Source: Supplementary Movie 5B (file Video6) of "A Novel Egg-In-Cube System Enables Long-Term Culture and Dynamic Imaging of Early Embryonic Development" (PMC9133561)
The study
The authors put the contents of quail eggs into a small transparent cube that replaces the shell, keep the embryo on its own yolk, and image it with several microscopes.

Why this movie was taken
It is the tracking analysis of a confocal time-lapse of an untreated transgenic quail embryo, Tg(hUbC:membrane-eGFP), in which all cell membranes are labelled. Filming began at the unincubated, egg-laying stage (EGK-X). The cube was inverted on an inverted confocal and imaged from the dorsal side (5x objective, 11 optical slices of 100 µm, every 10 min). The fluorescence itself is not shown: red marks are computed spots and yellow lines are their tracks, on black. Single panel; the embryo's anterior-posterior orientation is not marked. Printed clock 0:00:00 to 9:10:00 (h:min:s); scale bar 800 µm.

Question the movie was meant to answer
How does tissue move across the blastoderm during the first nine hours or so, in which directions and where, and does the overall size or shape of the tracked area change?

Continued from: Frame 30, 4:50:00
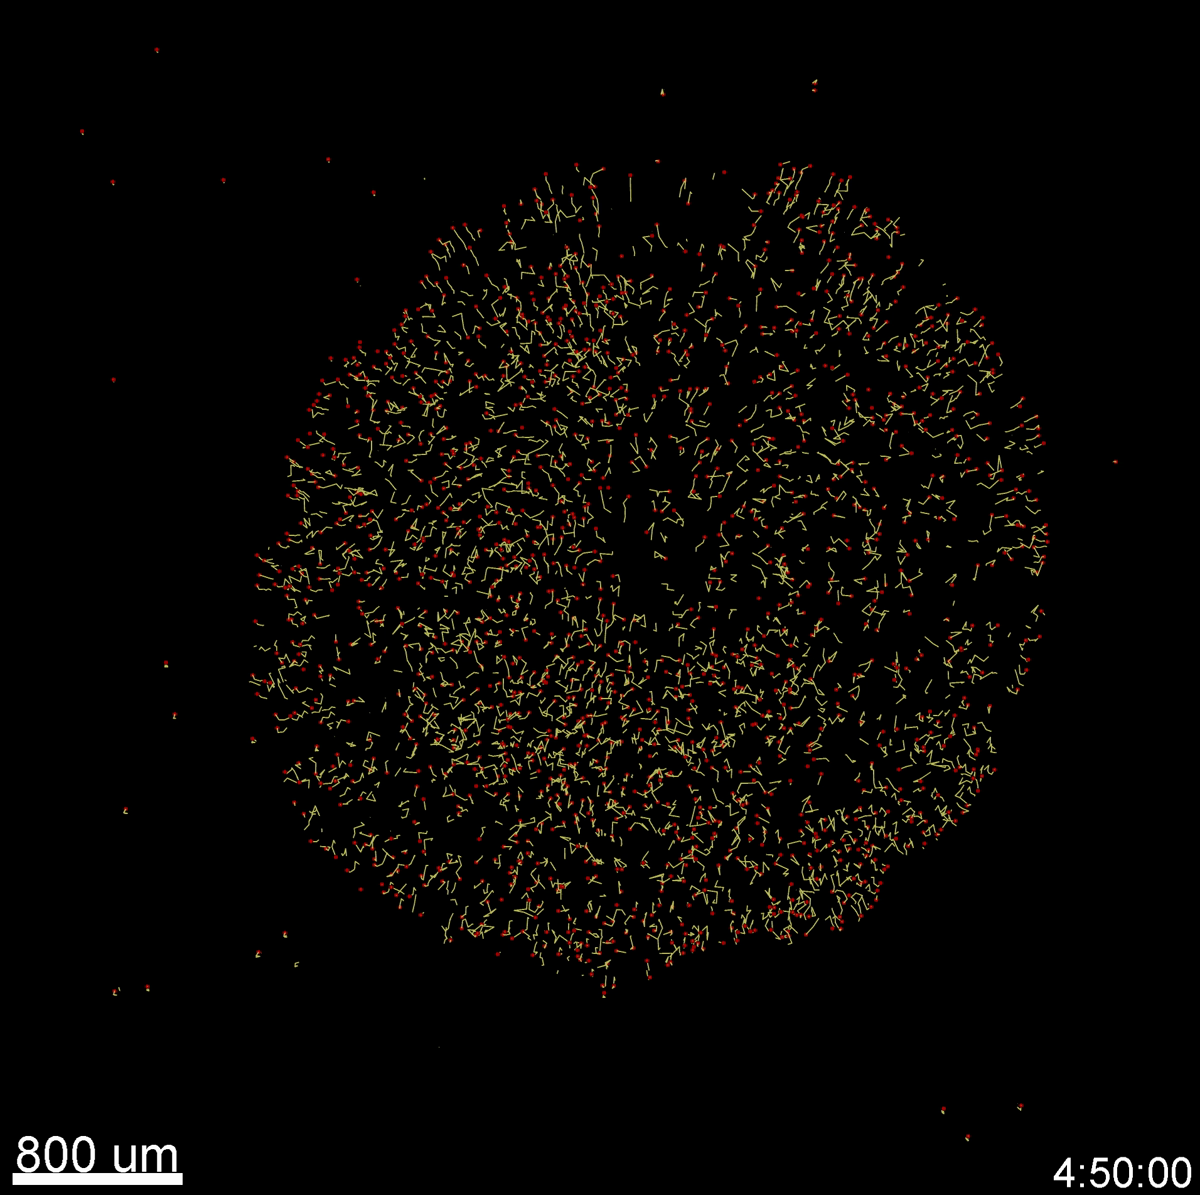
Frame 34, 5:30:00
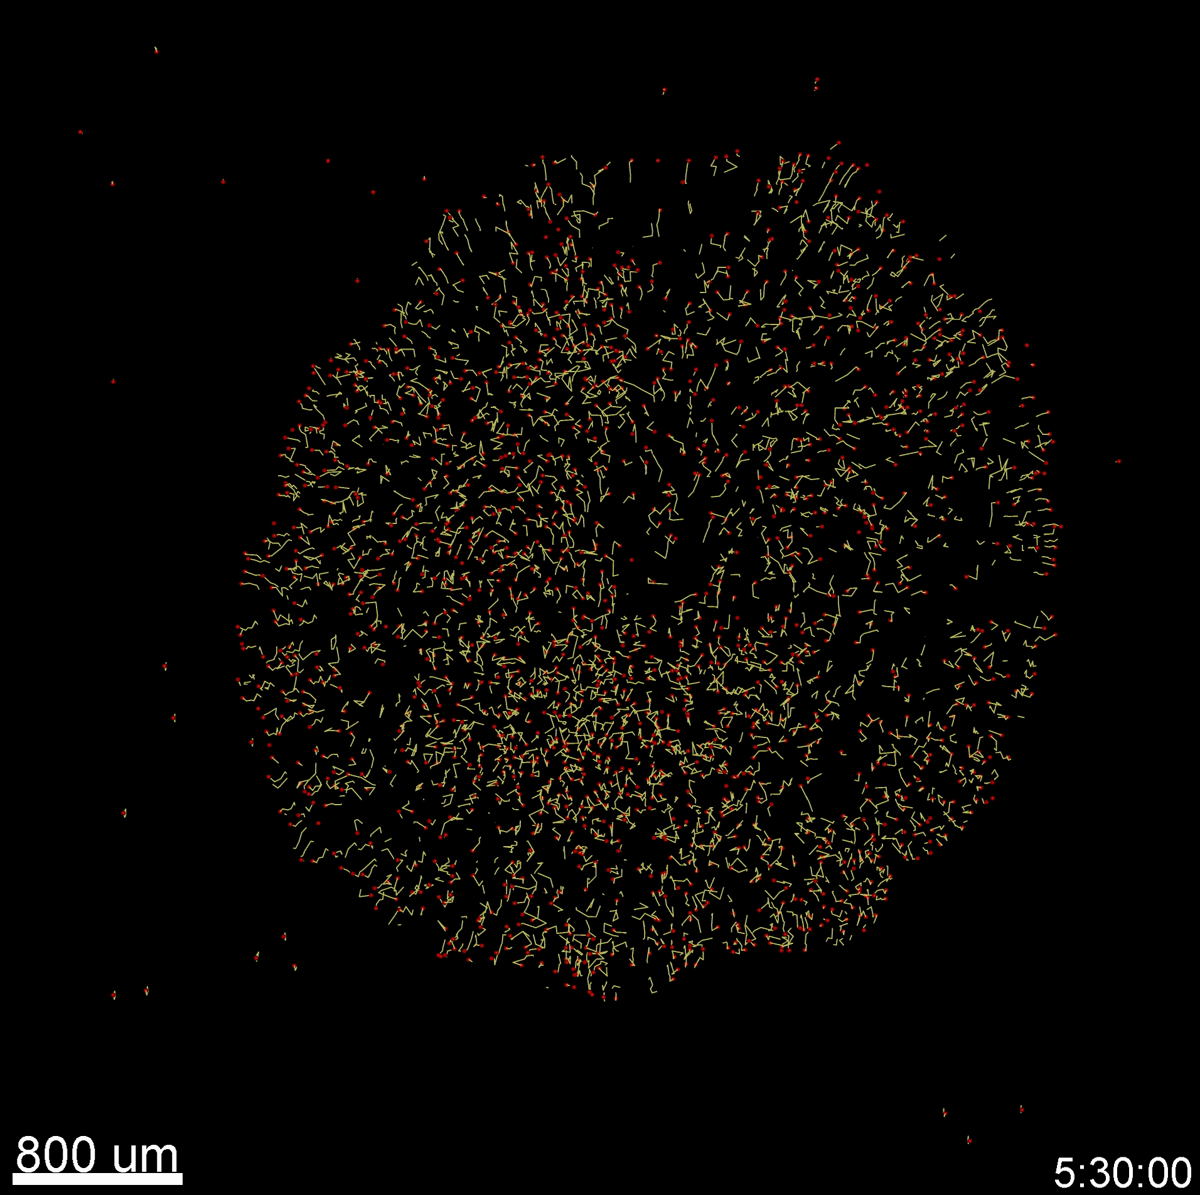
The blastoderm is now expanding around most of its circumference, so epiboly has become more even. Both flanks kept moving apart, by about 65 µm and 50 µm, or 1-1.5 µm/min. The far margin resumed after its pause: tissue on either side of its protruding tip advanced about 60-80 µm while the tip gained less, filling out the outline. The leading margin kept its pace, about 60 µm in most places and more on one shoulder. Outlying spots shifted only about 10 µm. The disc is now about 3.9 by 4.05 mm, nearly half again its starting area. Division, cell flattening and thinning of the sheet could all supply that area, and these tracks cannot separate them.

Inside, the paired vortices are near their clearest. Midline tissue streams toward the leading margin at about 2 µm/min, and tissue from both sides turns in behind it. In quail this rotation is powered by an actomyosin ring at the embryo margin that contracts most strongly posteriorly (PMC11424473). That fits a posterior far margin, but no tension or myosin is seen here. Advancing hypoblast could also add to the midline stream, since all membranes are labelled.

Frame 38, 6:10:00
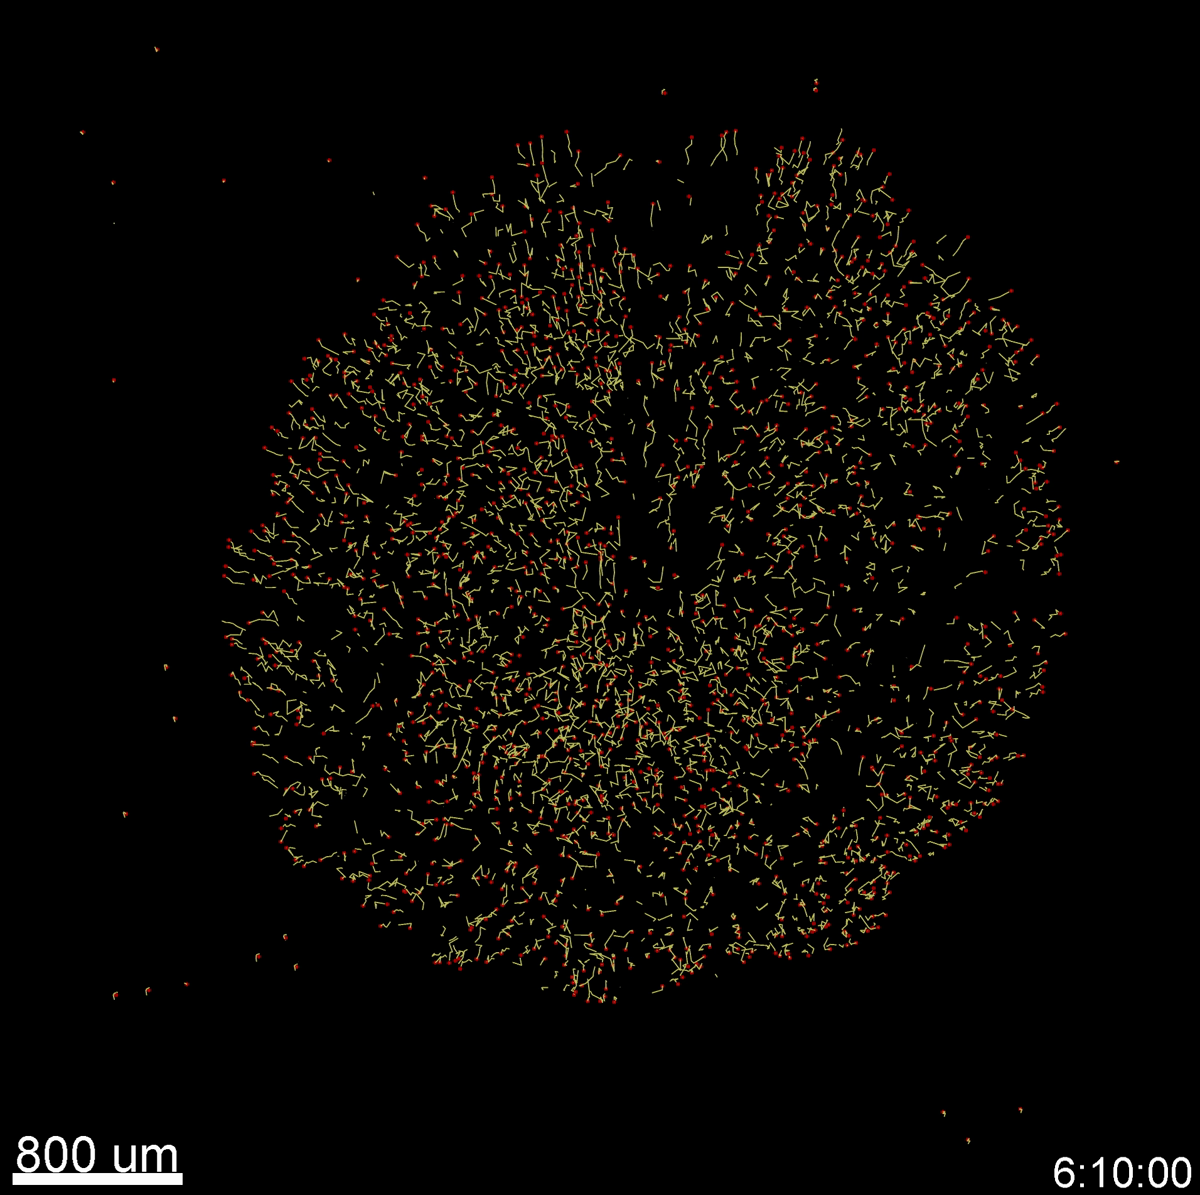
The blastoderm again advances most at the leading margin, partly because the whole disc slipped that way. Between 5:50 and 6:00 centre, flanks and rim all shifted about 20 µm toward the leading margin, while spots outside did not follow. Border tissue there gained about 60-110 µm in 40 minutes, so most of it is still spreading. One flank and its shoulder moved outward about 70 µm. The other flank gained up to about 40 µm and its shoulder nearer 90 µm. The far margin crept only 10-30 µm, its outward growth partly cancelled by the slip. The disc is now about 4.0 by 4.15 mm, roughly 55% above its starting area.

A narrow band of tracks running from the centre toward the leading margin makes the midline stream visible by eye. With the slip left out, this tissue still moves at about 2 µm/min, and tissue on both sides still turns as paired vortices. The band lies beside a straight line where spot density drops. That line stays fixed while tissue moves past, so it is probably a seam between image fields and explains much of the sparse centre; the flow continues on both sides of it.

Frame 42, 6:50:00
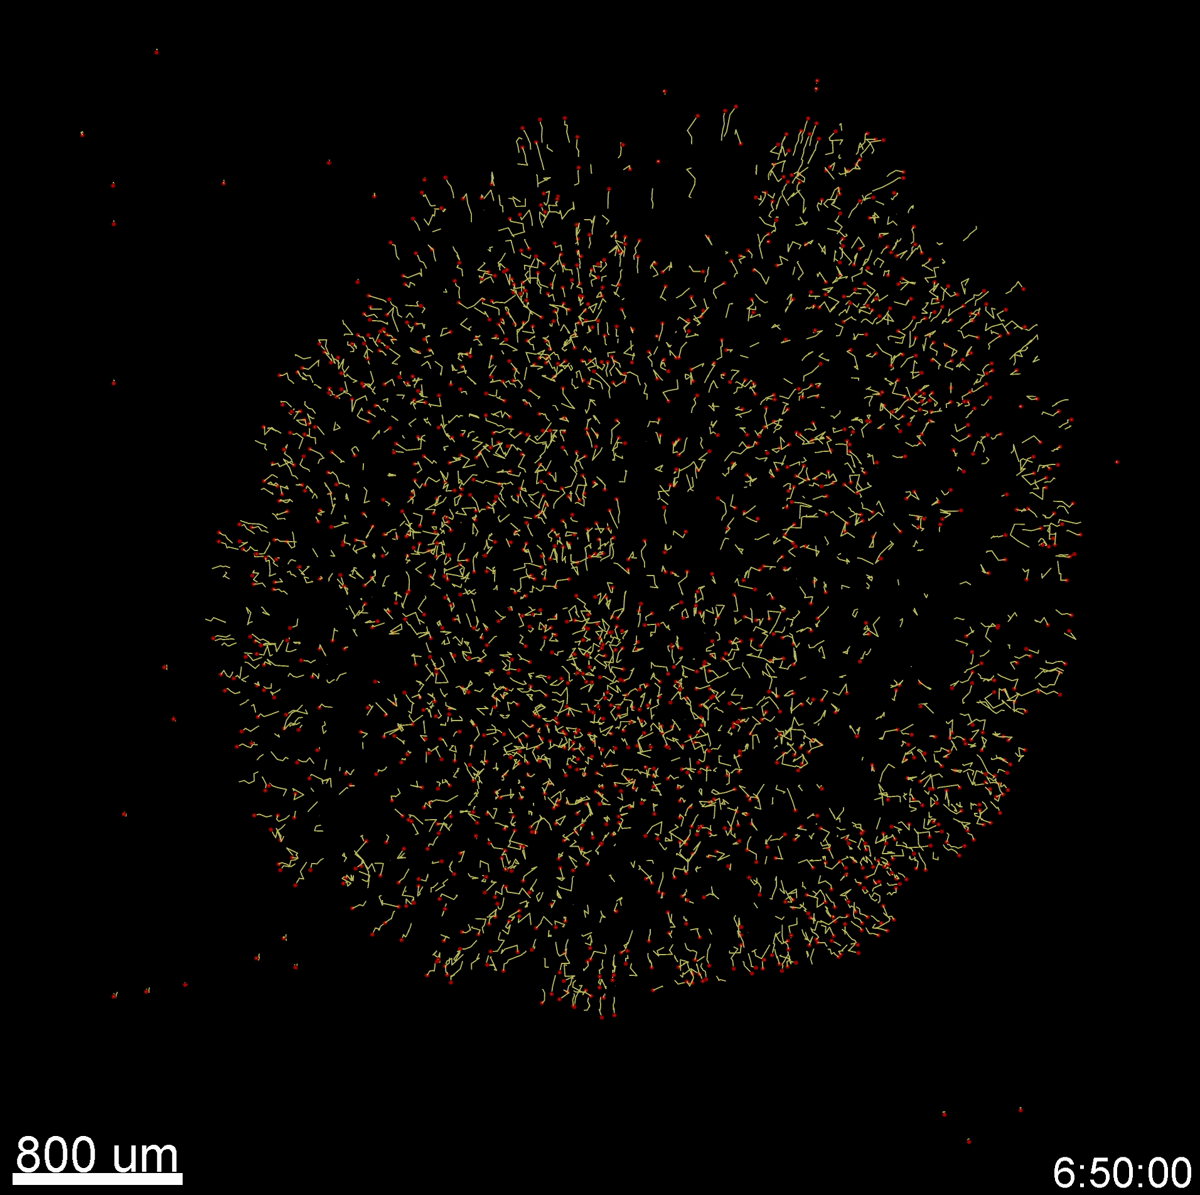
The blastoderm is now spreading on all four sides at similar speed, so expansion is more even again. Both flanks moved outward by about 70-75 µm. The leading margin gained 70-110 µm, and the tip of the far margin, which had crept, gained about 70 µm, most of it at close to 2 µm/min. One oblique stretch between a flank and the far margin lagged at roughly 10-40 µm. Outlying spots barely shifted. The disc is now about 4.1 by 4.3 mm, around 60% above its starting area.

Rim tracks point mostly outward, consistent with edge cells crawling and towing nearby sheet. Inside, the midline band looks more broken up by eye, but averaged tracks show that its tissue still streams toward the leading margin at about 2 µm/min. Tissue from both sides converges on it at 1-1.7 µm/min nearer the far margin, and the outer arms return at about 1-1.5 µm/min, so the paired vortices persist. Spot-poor gaps in both flanks line up at right angles to the suspected seam, strengthening that tiling explanation. Spots look sparser inside too, perhaps because the sheet is thinning, but weaker detection would look the same.

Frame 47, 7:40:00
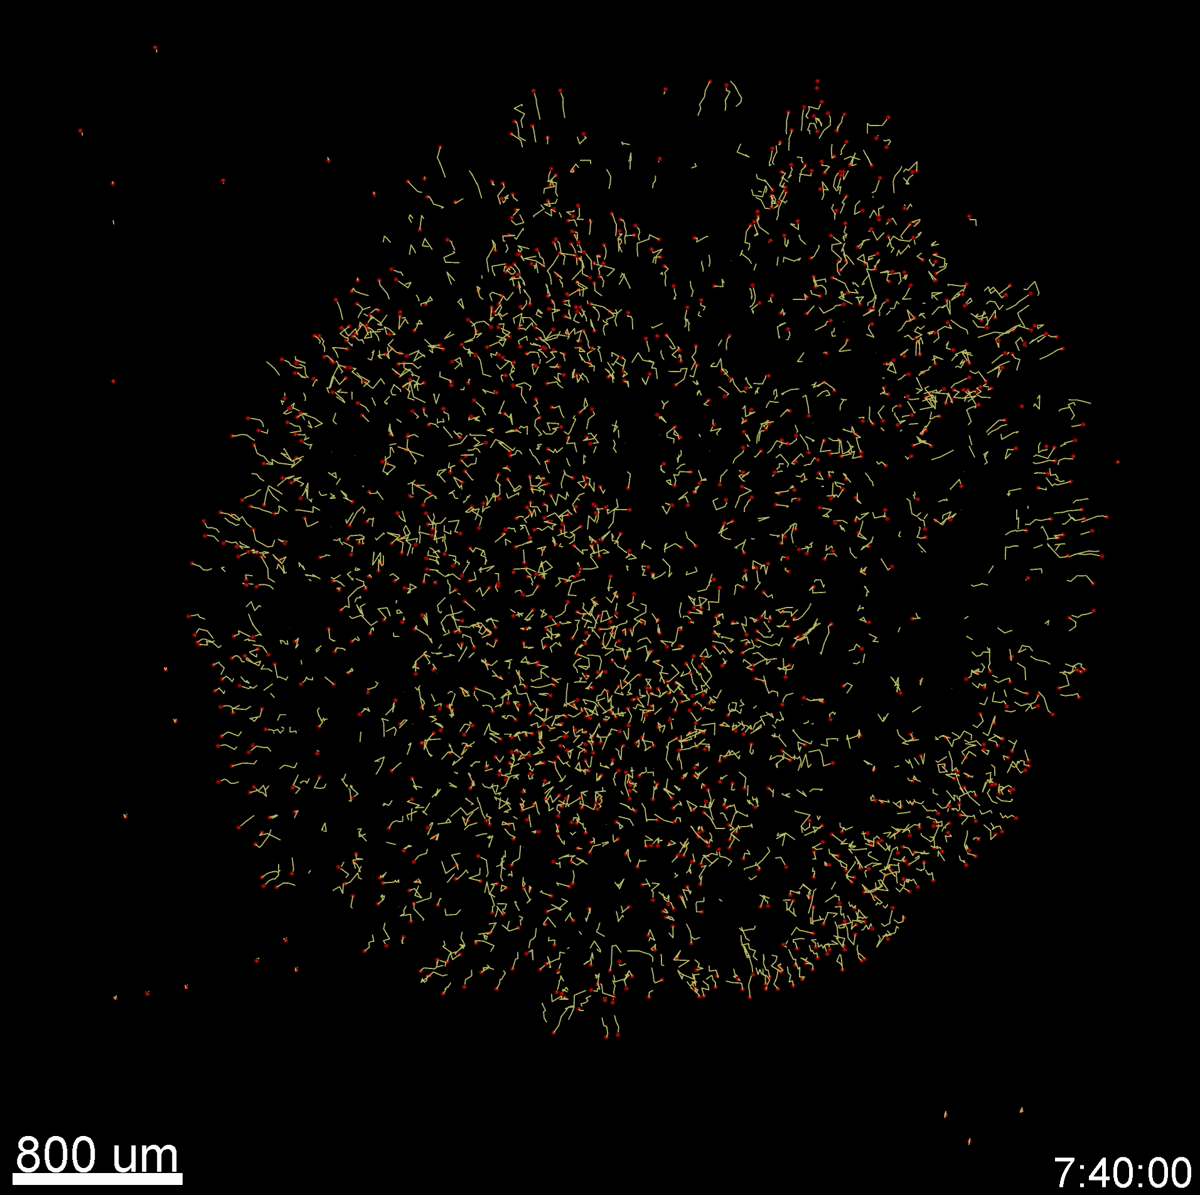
The blastoderm is now spreading at its fastest rate so far along one flank, while expansion continues on every side. That flank advanced about 130 µm in 50 minutes, roughly 2.6 µm/min, leaving long, nearly parallel outward tracks. The opposite flank gained about 85-105 µm, the leading margin 100-135 µm and the far tip about 85 µm, with oblique stretches beside the tip lagging. The disc is now about 4.3 by 4.5 mm, some 75-80% above its starting area. Part of the leading border has drawn level with or passed a stationary spot, so its tissue is moving relative to a fixed surface, probably the vitelline membrane.

Behind the fast flank, the spot-poor zone has widened. Crawling edge cells may be stretching and thinning the sheet there, although the suspected seam or weaker signal could also hide spots. Near the middle, single tracks still look short and mixed, yet their averages keep the paired vortices. Midline tissue moves toward the leading margin at about 2 µm/min, and both sides converge on it at 1-1.7 µm/min. Epiboly outside and streak-type flow inside thus run side by side, with the far margin probably posterior.

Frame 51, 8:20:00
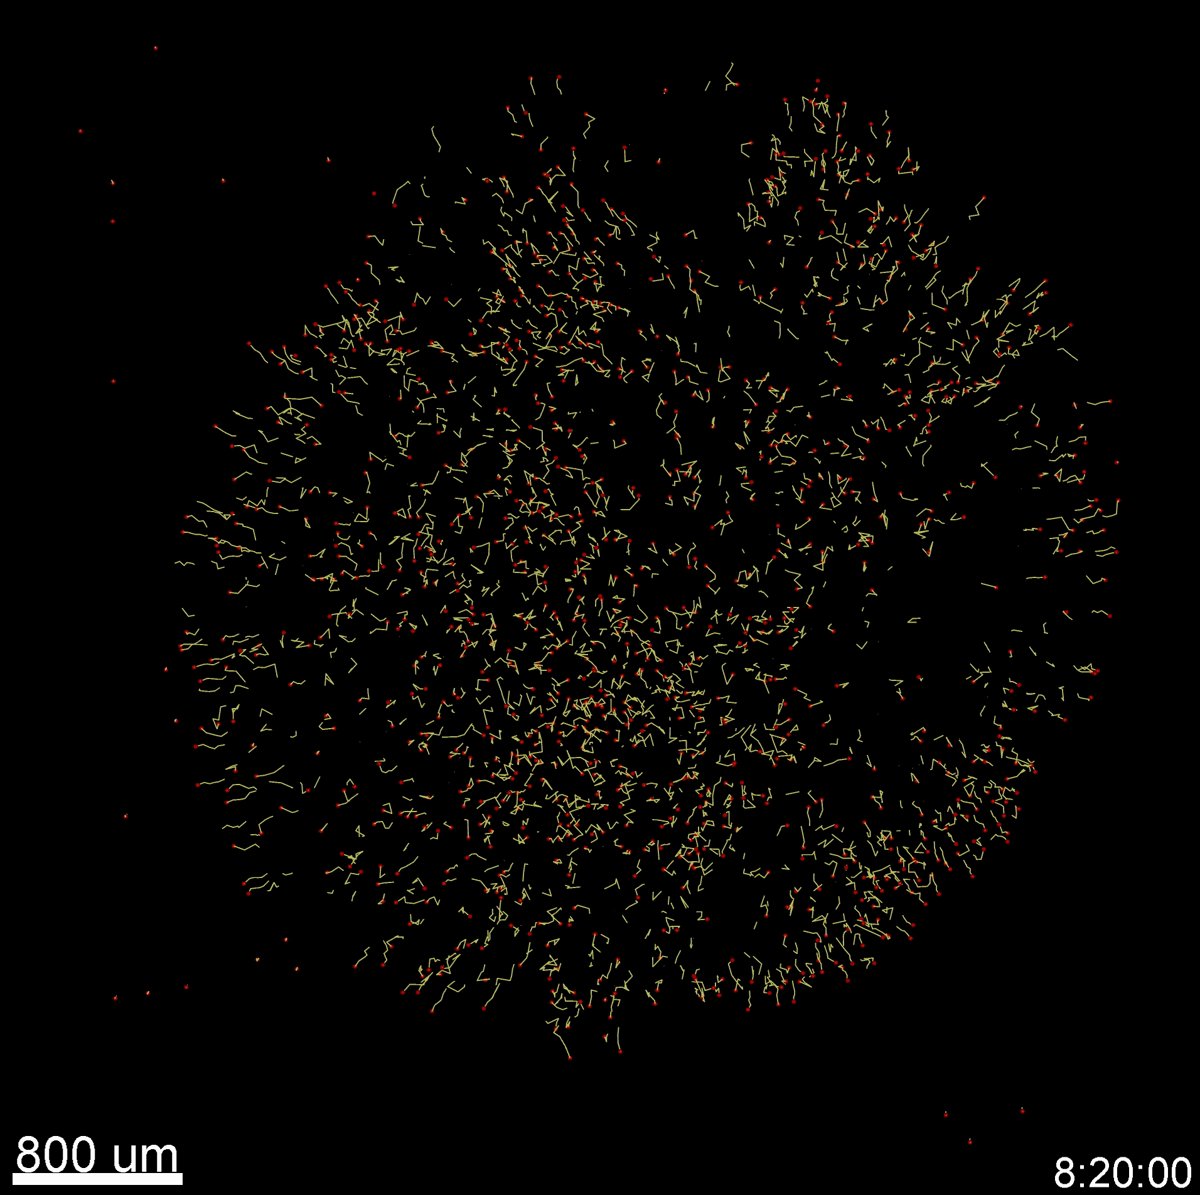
The blastoderm keeps spreading on every side, but the fastest border has switched to the other flank, so no single stretch of edge stays dominant. That flank and its shoulders advanced about 75-125 µm in 40 minutes, roughly 2-3 µm/min, leaving long outward tracks. The flank that led last time gained about 60-80 µm, and its border has now drawn level with a second stationary spot, again pointing to tissue moving over a fixed surface. The leading margin moved about 50-60 µm, judged from few spots, and the far margin mostly 60-110 µm. The disc is now about 4.45 by 4.6 mm, nearly 90% above its starting area.

These shifts in pace could reflect edge cells gripping the vitelline membrane unevenly, or the whole sheet sliding slightly toward the faster flank. Inside, averaged tracks still show midline tissue moving toward the leading margin at about 1.7 µm/min. Inflow has become unequal, near 2 µm/min from one side and about 0.5 from the other, and the outer arms return at about 1 µm/min. The paired vortices persist, but the drawn spots cannot show whether a streak has thickened at their meeting line.

